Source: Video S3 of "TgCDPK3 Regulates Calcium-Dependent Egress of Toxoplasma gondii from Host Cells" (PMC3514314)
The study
The authors tag, mutate and knock out TgCDPK3, a plant-like kinase of this intracellular parasite, and test what it does in the parasite's growth cycle in cultured human foreskin fibroblasts, including motility, invasion and exit from the host cell.

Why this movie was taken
It shows intracellular knockout parasites (ΔTgCDPK3, made in the RH Δku80 strain) grown about 30 h in fibroblasts, then treated with 8 µM calcium ionophore A23187 to stimulate calcium signalling. Single panel, greyscale transmitted light (apparently phase contrast; the paper does not say), no fluorescent marker. The caption puts ionophore addition at 30 s. The printed clock, read as min:s, runs from 01:20 to 10:04, so the addition is probably before the first frame. Frames are about 2 s apart by the clock (the methods say 3 s). No scale bar is visible.

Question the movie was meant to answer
After the ionophore, do these parasites change in position, shape or at the apical tip (the conoid), when, and do they stay in or leave the host cell?

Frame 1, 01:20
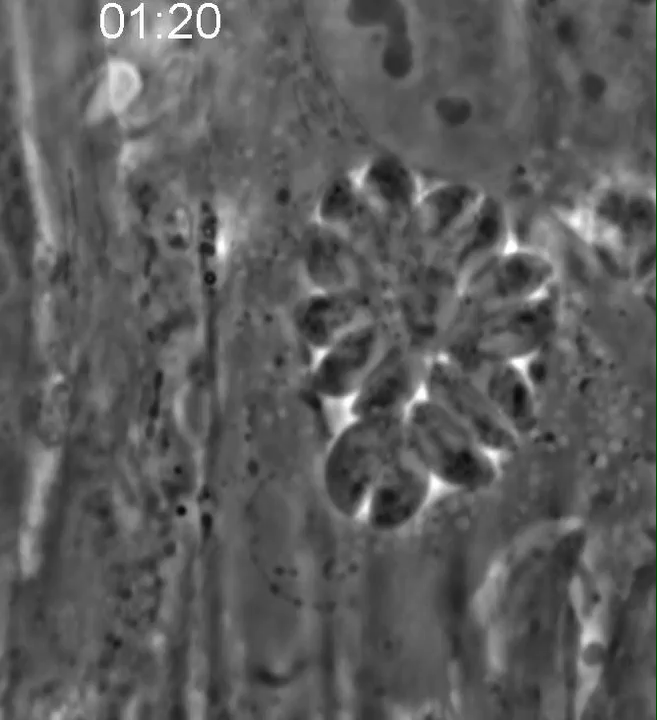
The system is a human fibroblast carrying a clone of *Toxoplasma* tachyzoites inside a parasitophorous vacuole, the membrane compartment the parasite builds when it invades. Repeated division without separation has produced a rosette. About 14 to 16 plump, tapered parasites are in view, arranged like petals around a common centre. In such rosettes the basal ends generally meet at a residual body, while the apical ends, with the conoid and secretory organelles, face outward. The rosette lies beside what is probably the host nucleus, a large smooth area with dark nucleoli, and part of another vacuole lies at the edge of the field.

In wild-type parasites, a calcium rise triggers microneme secretion, conoid extrusion and actin-myosin motility. The secreted perforin PLP1 helps breach the vacuole, and the parasites glide out, usually within minutes of ionophore. A23187 imposes that calcium rise directly, so the movie asks which of these steps still run without TgCDPK3.

By the caption, ionophore has probably been present for about 50 s, yet the rosette is still ordered and tightly packed. Phase-bright wedges of vacuolar space separate the parasites' outer ends, and the host cell looks intact. No parasite is outside the rosette, and no protruding conoid can be made out. One frame cannot show whether the parasites are already moving.

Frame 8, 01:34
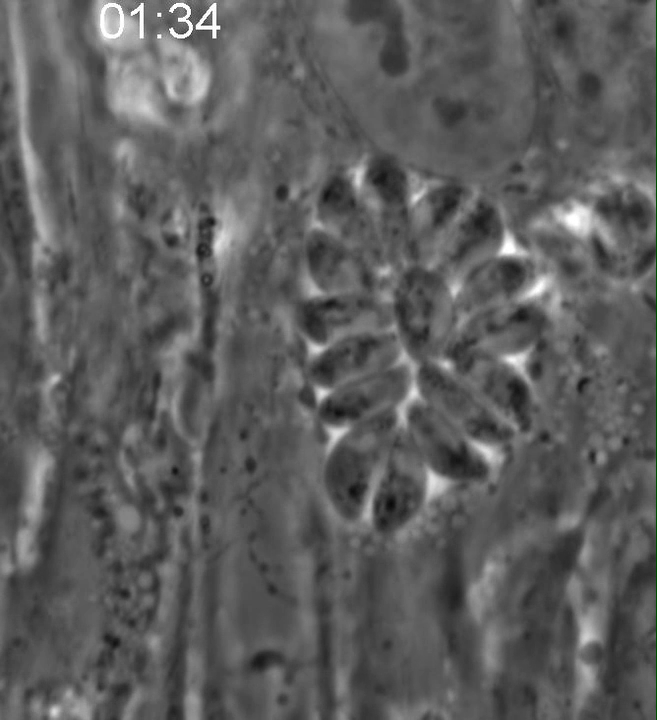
The knockout parasites are still held in their rosette about a minute after the probable ionophore addition. None has glided or left its place, and the vacuole keeps its outline against the host nucleus. The apparent rearrangement is mostly a focus change: between 01:28 and 01:32 the host nuclear edge and cytoplasmic granules change along with the parasites, so the longer bodies, narrower gaps and new cleft angles cannot be read as shape change, turning or vacuolar shrinkage.

The new plane shows the clone better. A parasite lies over the centre, so the rosette is three-dimensional, and about 16 can now be counted, which fits four rounds of synchronous division from one invader. Their tapered inner ends converge, as expected for a shared residual body.

No protruding conoid can be resolved, so calcium may already be rising inside them without visible motor output. In other work 98% of parental vacuoles had lysed by two minutes of ionophore, against under 2% for a TgCDPK3 knockout (PMC3510250), so one minute of stillness does not yet establish a defect.

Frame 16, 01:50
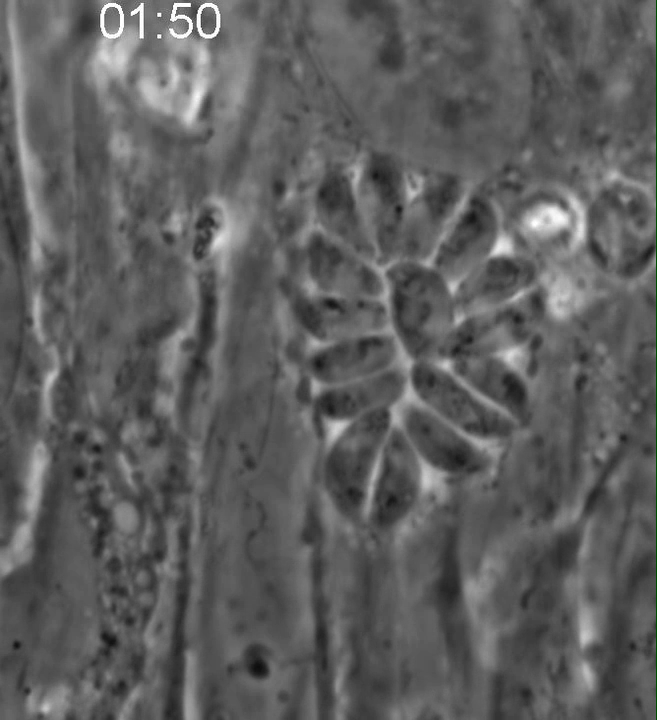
The knockout parasites are still not using their motility machinery to leave: about 80 s after the probable ionophore addition, all 16 or so keep the same neighbours, and none slides or constricts. The vacuole remains closely packed beside the host nucleus.

The sharper parasite borders, the seemingly broader central parasite and the paler cell interiors come with a second focus shift, mostly between 01:44 and 01:48, when the host nuclear edge also blurs. They are therefore not evidence of swelling or a calcium response. The round, bright-centred body beside the neighbouring vacuole becomes distinct in the same step, so it cannot be read as a new vesicle or an escaping parasite.

In this plane small dark knobs lie just beyond the outer ends of several parasites on the flank away from the neighbouring vacuole. Apical ends generally face outward, so these could be apical ends bending out of the plane. They are over 1 µm across if a tachyzoite is 6–7 µm long, too large to be the conoid alone, which is about 0.25 µm high (PMC10190553), and one was already visible at 01:20. Host organelles pressed against the vacuole remain possible. Microneme secretion and vacuole permeabilisation cannot be judged without a reporter.

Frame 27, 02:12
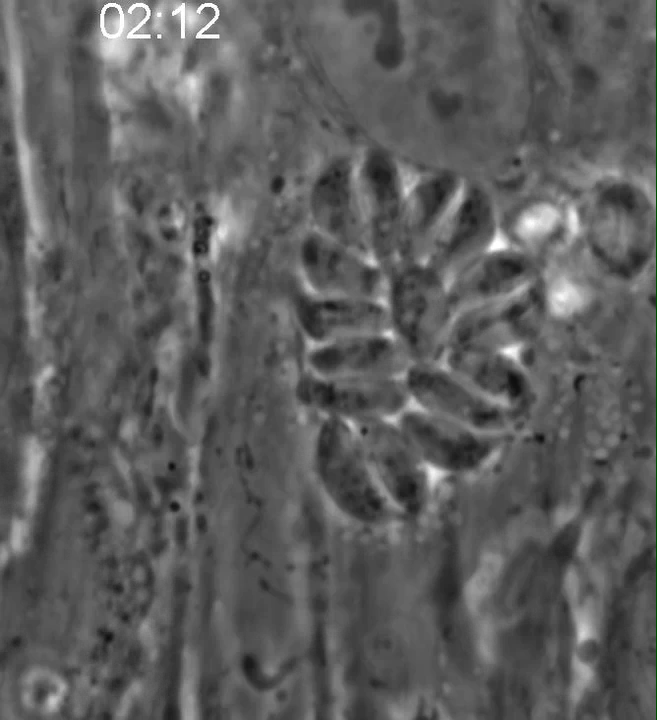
The knockout clone has begun to move without leaving its vacuole. The two parasites at the rosette edge farthest from the host nucleus turn as a unit: the cleft between them swings by about 30–35° between 02:02 and 02:12, already well under way by 02:08 before the main focus change. Their inner ends move sideways off the common centre while their outer ends move the opposite way. This is the first convincing reorientation, roughly 100 s after the probable ionophore addition. It fits brief motor activity triggered by calcium, so loss of TgCDPK3 probably does not abolish every motile response; elsewhere TgCDPK3 mutants start moving less readily and more slowly, but do move (PMC4636360). Passive shifting within the vacuole remains possible.

The parasites next to the pair, on the flank away from the neighbouring vacuole, level out over the same interval, perhaps displaced by the pair, though focus contributes. Until about 02:08 dark knobs more than 1 µm wide cap several outer ends there, too large to be conoids alone; they blur with the focus step by 02:12. The others keep their neighbours, and the clone stays beside the host nucleus. One parasite on the side toward the neighbouring vacuole now looks curved, but the focal shift makes this uncertain. Local movement has begun, but gliding across the vacuole and host membranes has not.

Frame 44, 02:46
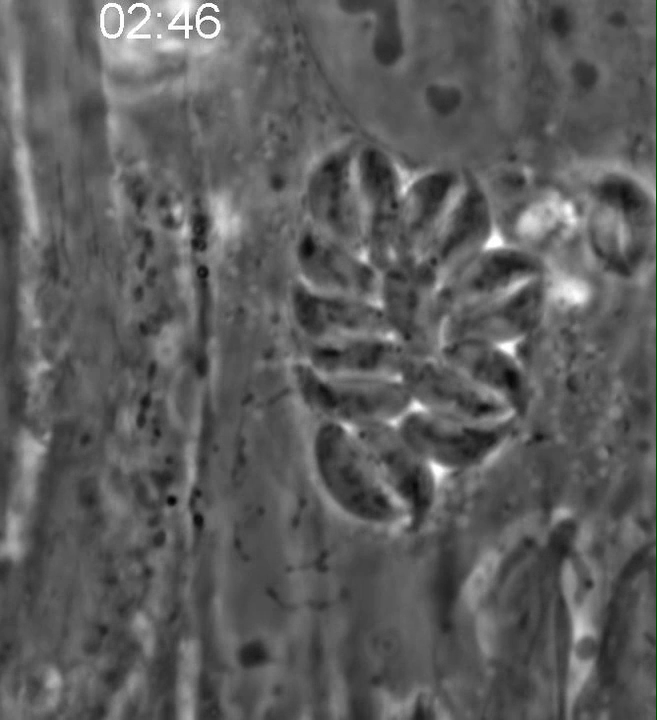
The knockout clone has not turned its earlier local shift into escape: just over two minutes after the probable ionophore addition, every parasite is still in the vacuole beside the host nucleus. The pair farthest from that nucleus keeps its tilt but does not slide or swing further, so the movement was a short reorientation rather than the start of gliding. Any calcium-triggered motor output is probably weak or intermittent, although passive settling would look similar.

The parasite that seemed curved at 02:12 looks plump and smooth again by 02:34, with the same neighbours, so that bend was probably a focal effect.

Between 02:40 and 02:46 the central parasite fades and several outer ends look more pointed, including one in the tilted pair, but the host nucleoli sharpen too. This focal change means the pointed tips cannot be taken as conoid extrusion. The vacuole shows no clear collapse, though its permeability cannot be judged here.

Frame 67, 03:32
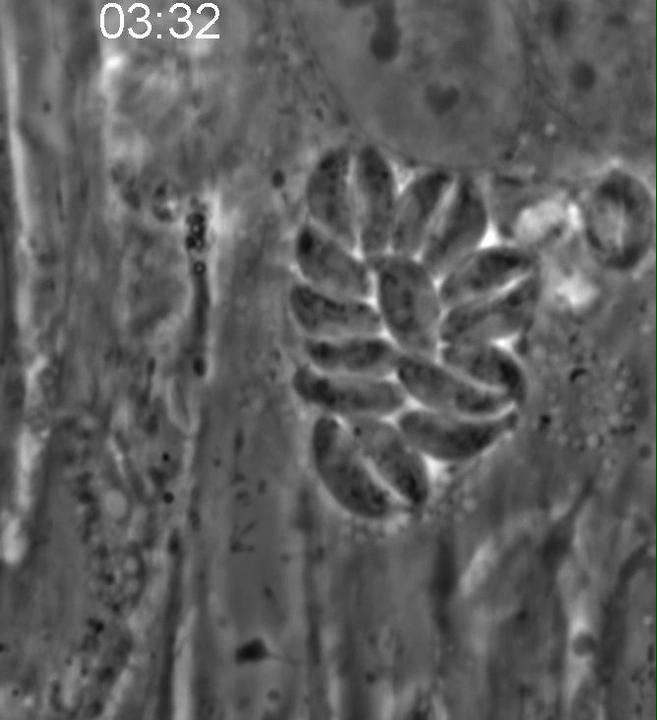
The knockout clone is still holding in its vacuole about three minutes after the probable ionophore addition. All 16 or so parasites keep the same neighbours, and the tilted pair neither slides nor swings further, so that brief shift has not grown into gliding. In other work 98% of parental vacuoles, but under 2% of TgCDPK3-knockout ones, had lysed after two minutes of ionophore (PMC3510250). This clone therefore behaves as a delayed mutant should, though that study used 1 µM and this movie has no control.

The central parasite returns and the pointed outer ends look smooth and rounded again as focus drifts after about 03:08, so those tips belong to one depth and cannot be read as extruding and retracting.

Beyond the rosette, a phase-bright, folded structure reshapes from about 02:54 and flattens by 03:16. It could be host membrane ruffling, since A23187 also raises host calcium, or something lying above the cell. Thread-like host organelles, probably mitochondria, disappear below the rosette, but the focus drift prevents calling this fragmentation.

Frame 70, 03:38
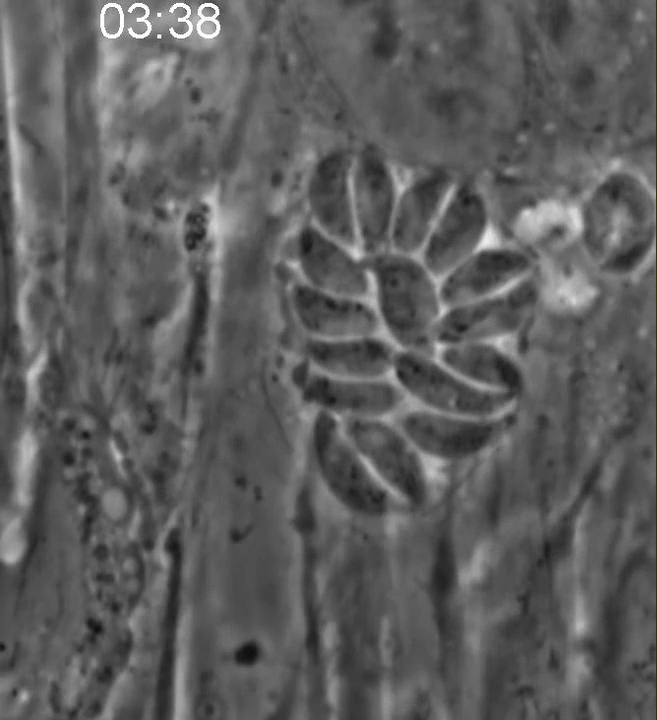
The knockout clone stays put: over these six seconds, a little over three minutes after the probable ionophore addition, all 16 or so parasites keep their places and neighbours, the tilted pair included. None glides, twists or constricts. Calcium-triggered motility is still not being sustained.

What changes is mainly the focal plane, between 03:34 and 03:38: the host nucleoli blur and different cytoplasmic granules appear as the vacuolar clefts become continuous thin lines. The parasites' paler, more even interiors are therefore not evidence of a calcium response.

The return of this plane brings back dark knobs at the outer ends of a few parasites on the side away from the neighbouring vacuole, in the same places as before 02:10. One now directly caps an outer end. They therefore look like lasting structures at this depth rather than passing granules. At more than 1 µm wide they are several times too big for the conoid itself, so a bent or narrowed apical end, or a host organelle against the vacuole, fits better.

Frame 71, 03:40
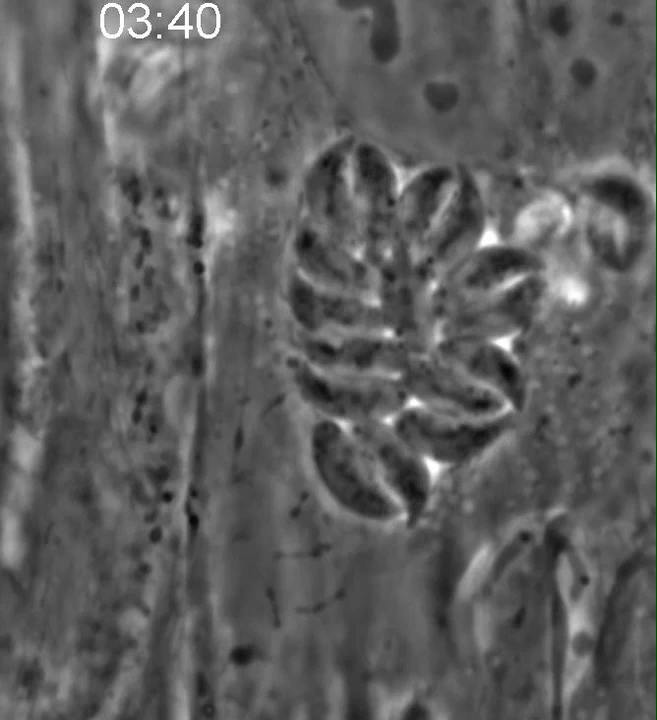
The knockout clone is still not leaving: over these two seconds, a little over three minutes after the probable ionophore addition, the outer parasites keep their places and neighbours, and the tilted pair does not slide. Focus jumps to the plane of the host nucleoli, so the central parasite fading, the mottled interiors and the brighter vacuolar corners are not a sudden calcium response.

Returning to this plane is still informative. Pointed outer ends reappear, including one in the tilted pair, as at 02:46. They are therefore probably a lasting feature seen only at this depth: most likely the apical taper, since a conoid adds only about 0.25 µm and could not be told apart here. The dark knobs of 03:38 drop out of focus in the same way, so their absence says nothing for or against apical extension. The flank parasite that had a knob on its outer end shows a blunt end in this plane.

Short thread-like host organelles, probably mitochondria, are visible again below the rosette, so their earlier disappearance was at least partly focal; some fragmentation remains possible.

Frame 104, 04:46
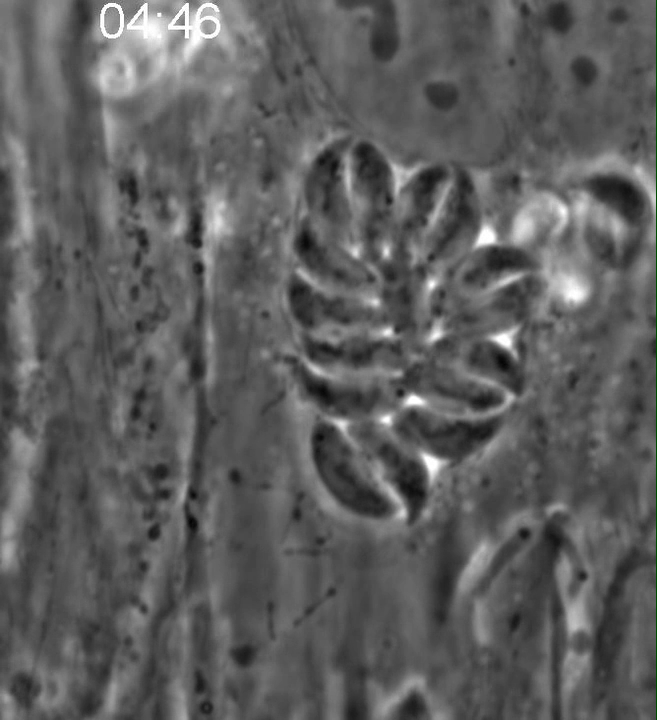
One knockout parasite changes shape while the clone stays in its vacuole. On the flank away from the neighbouring vacuole, beside the tilted pair, its blunt outer end at 03:40 narrows from about 03:56 into a finger roughly 1 µm wide and 2 µm long by 04:14–04:22, and a clear vacuolar cleft opens beside it. The nuclear plane at 04:06 matches that at 03:40, so this extension is probably real. It is slow and far larger than an extruding conoid, so it fits weak calcium-driven stretching of the apical end, or the parasite being squeezed. The finger ends against a dark host granule.

After a focus step at 04:24 the finger looks thinner but persists to 04:46. The narrow tip in the tilted pair fades by 04:22 and returns with that step, so it is depth-limited and conoid or natural taper remains unresolved. All parasites keep their neighbours and the pair has not slid. More than four minutes after the probable ionophore addition, motility still does not become escape, consistent with delayed egress, though without a control.

The phase-bright structure beyond the rosette curls into a ring-like form by about 04:12 and keeps reshaping. Thread-like organelles, probably mitochondria, rearrange but include a long thread, arguing against complete fragmentation.

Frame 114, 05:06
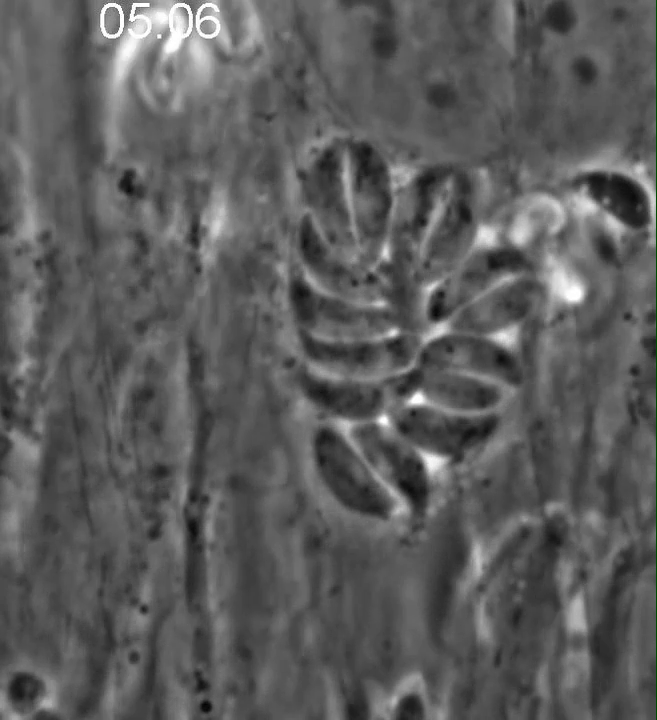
The knockout clone is still held in its vacuole about four and a half minutes after the probable ionophore addition. Up to 05:02, at steady focus, every parasite keeps its place and neighbours, the tilted pair does not slide, and the flank parasite drawn out into a finger holds that shape without gliding. This is a real pause in locomotion, so the calcium stimulus still is not producing sustained gliding, although weak signalling or microneme secretion could be running unseen.

The fuller, lens-shaped bodies and thinner clefts at 05:06 come with a focal step after 05:02, which also blurs the nucleoli and swaps the visible host granules, so they do not show swelling or relaxation. The narrow tip in the tilted pair persists until that step and then blunts, which fits a depth-limited feature and leaves conoid or natural taper unresolved.

The phase-bright ring beyond the rosette opens and refolds into several loops between 04:50 and 05:02, before focus shifts, so its movement is real. Host membrane or an object above the cell could do this.

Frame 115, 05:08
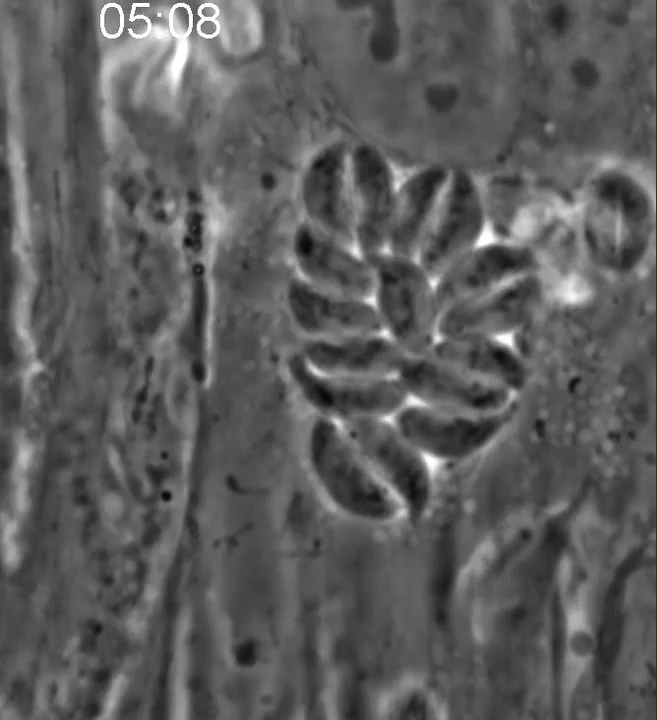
The knockout clone is still held in its vacuole, a little over four and a half minutes after the probable ionophore addition. The outer parasites keep their neighbours and the tilted pair does not slide, so there is still no sustained gliding. Focus jumps within these two seconds, sharpening the host nucleoli and bringing the central parasite back, so the apparent reshuffling near the centre is not calcium-triggered movement.

The finger on the flank parasite beside the tilted pair is strong again in this plane, curving out past its neighbour much as at 04:22, with a clear cleft beside it. It has therefore lasted about a minute. At roughly 1 µm wide it is a stretched or narrowed apical end rather than a bare conoid. The tilted pair's tip is only weakly pointed here, and conoid and natural taper stay unresolved.

The neighbouring vacuole again shows a cleft down its middle, as in earlier frames at this depth, so it probably holds at least two parasites side by side, also still inside. The host's thread-like organelles below the rosette are short and scattered; if they are mitochondria, this fits partial fragmentation from host calcium, but different depths could show different pieces.

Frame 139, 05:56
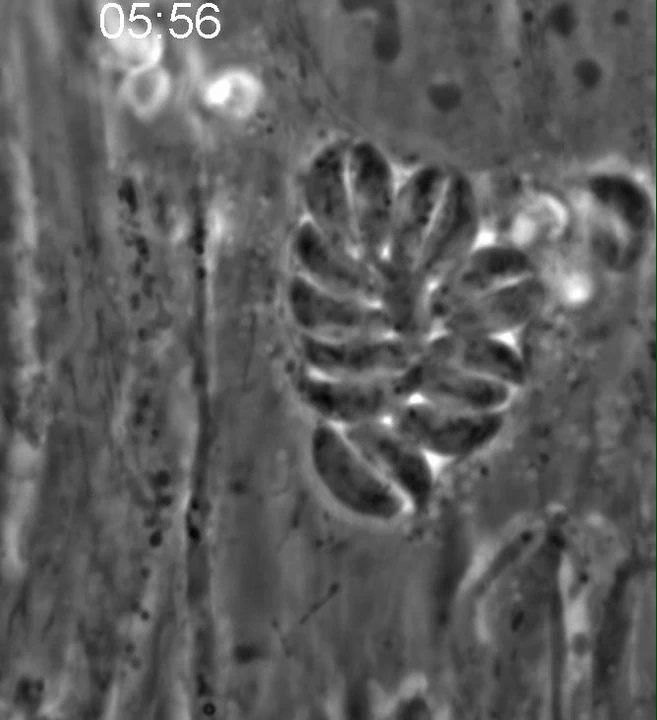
The knockout clone is still held in its vacuole nearly five and a half minutes after the probable ionophore addition. Through 05:52, at nearly steady focus, the parasites keep their places and neighbours, the tilted pair included, so none is gliding. They are not quite inert: the finger on the flank parasite persists, and the clear cleft beside it widens by about half up to 05:36. On the opposite side a dark knob under 1 µm across becomes distinct by 05:24 where two outer ends meet, and stays. It could be an apical tip or a host granule. With calcium presumably raised throughout, the missing step probably lies between small local shape change and sustained motility or vacuole breach, though there is no control and secretion cannot be seen.

Between 05:52 and 05:56 the focal plane changes: the host nuclear edge disappears and different cytoplasmic granules appear. The fading central parasite, the loss of the finger and knob, and the lost cleft in the neighbouring vacuole are therefore not evidence of movement, retraction or egress.

The phase-bright structure beyond the rosette curls into rings by 05:24, spreads around 05:40 and rounds into separate loops by 05:48, which could be host ruffling or blebbing, or something moving above the cell.

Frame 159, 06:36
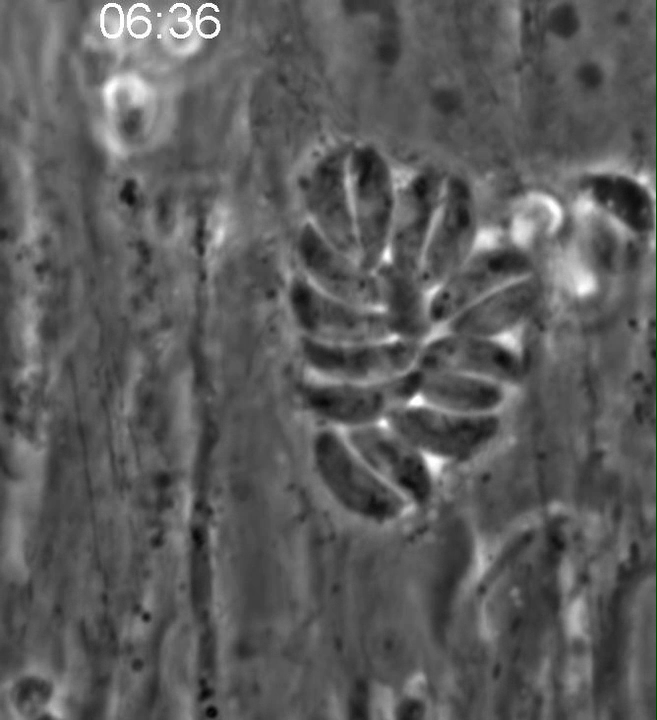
The knockout clone is still held in its vacuole at about six minutes after the probable ionophore addition. Every parasite keeps its neighbours, and the tilted pair neither slides nor swings further. The longer cleft between the two parasites facing the neighbouring vacuole appears by 06:02 with a small focus change and then stays put, so it is not a new movement. Calcium-triggered motility thus remains unproductive, which strengthens the case for delayed egress, still without a control. The finger on the flank parasite is not seen in this plane, so whether it has withdrawn is unclear, and no extruded conoid can be identified.

The phase-bright structure beyond the rosette keeps remodelling. Of its two loops, the one nearer the rosette spreads into a sheet by 06:02 and is gone by 06:30, leaving a faint edge. The other elongates, collapses into a curved fold and rounds up again by 06:36. Such changes within seconds are faster than actin-driven ruffles usually extend. A loose membrane fold, blebs or an object above the cell would also fit, so this is not firm evidence of host activity, and it does not show that the parasites' own calcium has risen.

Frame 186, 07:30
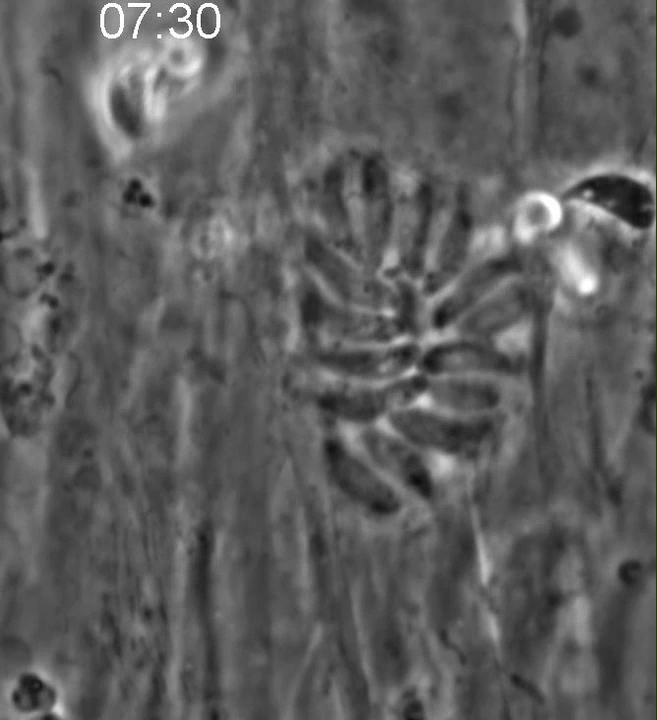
The knockout clone is still held in its vacuole about seven minutes after the probable ionophore addition. At nearly steady focus through 07:28, every parasite, including the tilted pair, keeps its place, outline and neighbours, adding about 50 seconds of real stillness. If the ionophore is keeping calcium raised, time alone is not restoring sustained motility without TgCDPK3. That deepens the case for delayed egress, though with no control and no view of secretion.

By 07:30 the focal plane has shifted strongly: the host nucleoli fade and long fibres, probably stress fibres, appear around the vacuole. The slimmer parasites and wider, hazier clefts therefore show neither shrinkage nor vacuole breakdown. The crescent-shaped body sharpening at the neighbouring vacuole was already there, so it is not newly emerging.

The phase-bright structure beyond the rosette keeps cycling: it extends into several loops by 06:54, opens into a broad rim around 07:04 and refolds by 07:12, within seconds each time. Whether it is host membrane or lies above the cell is unresolved.

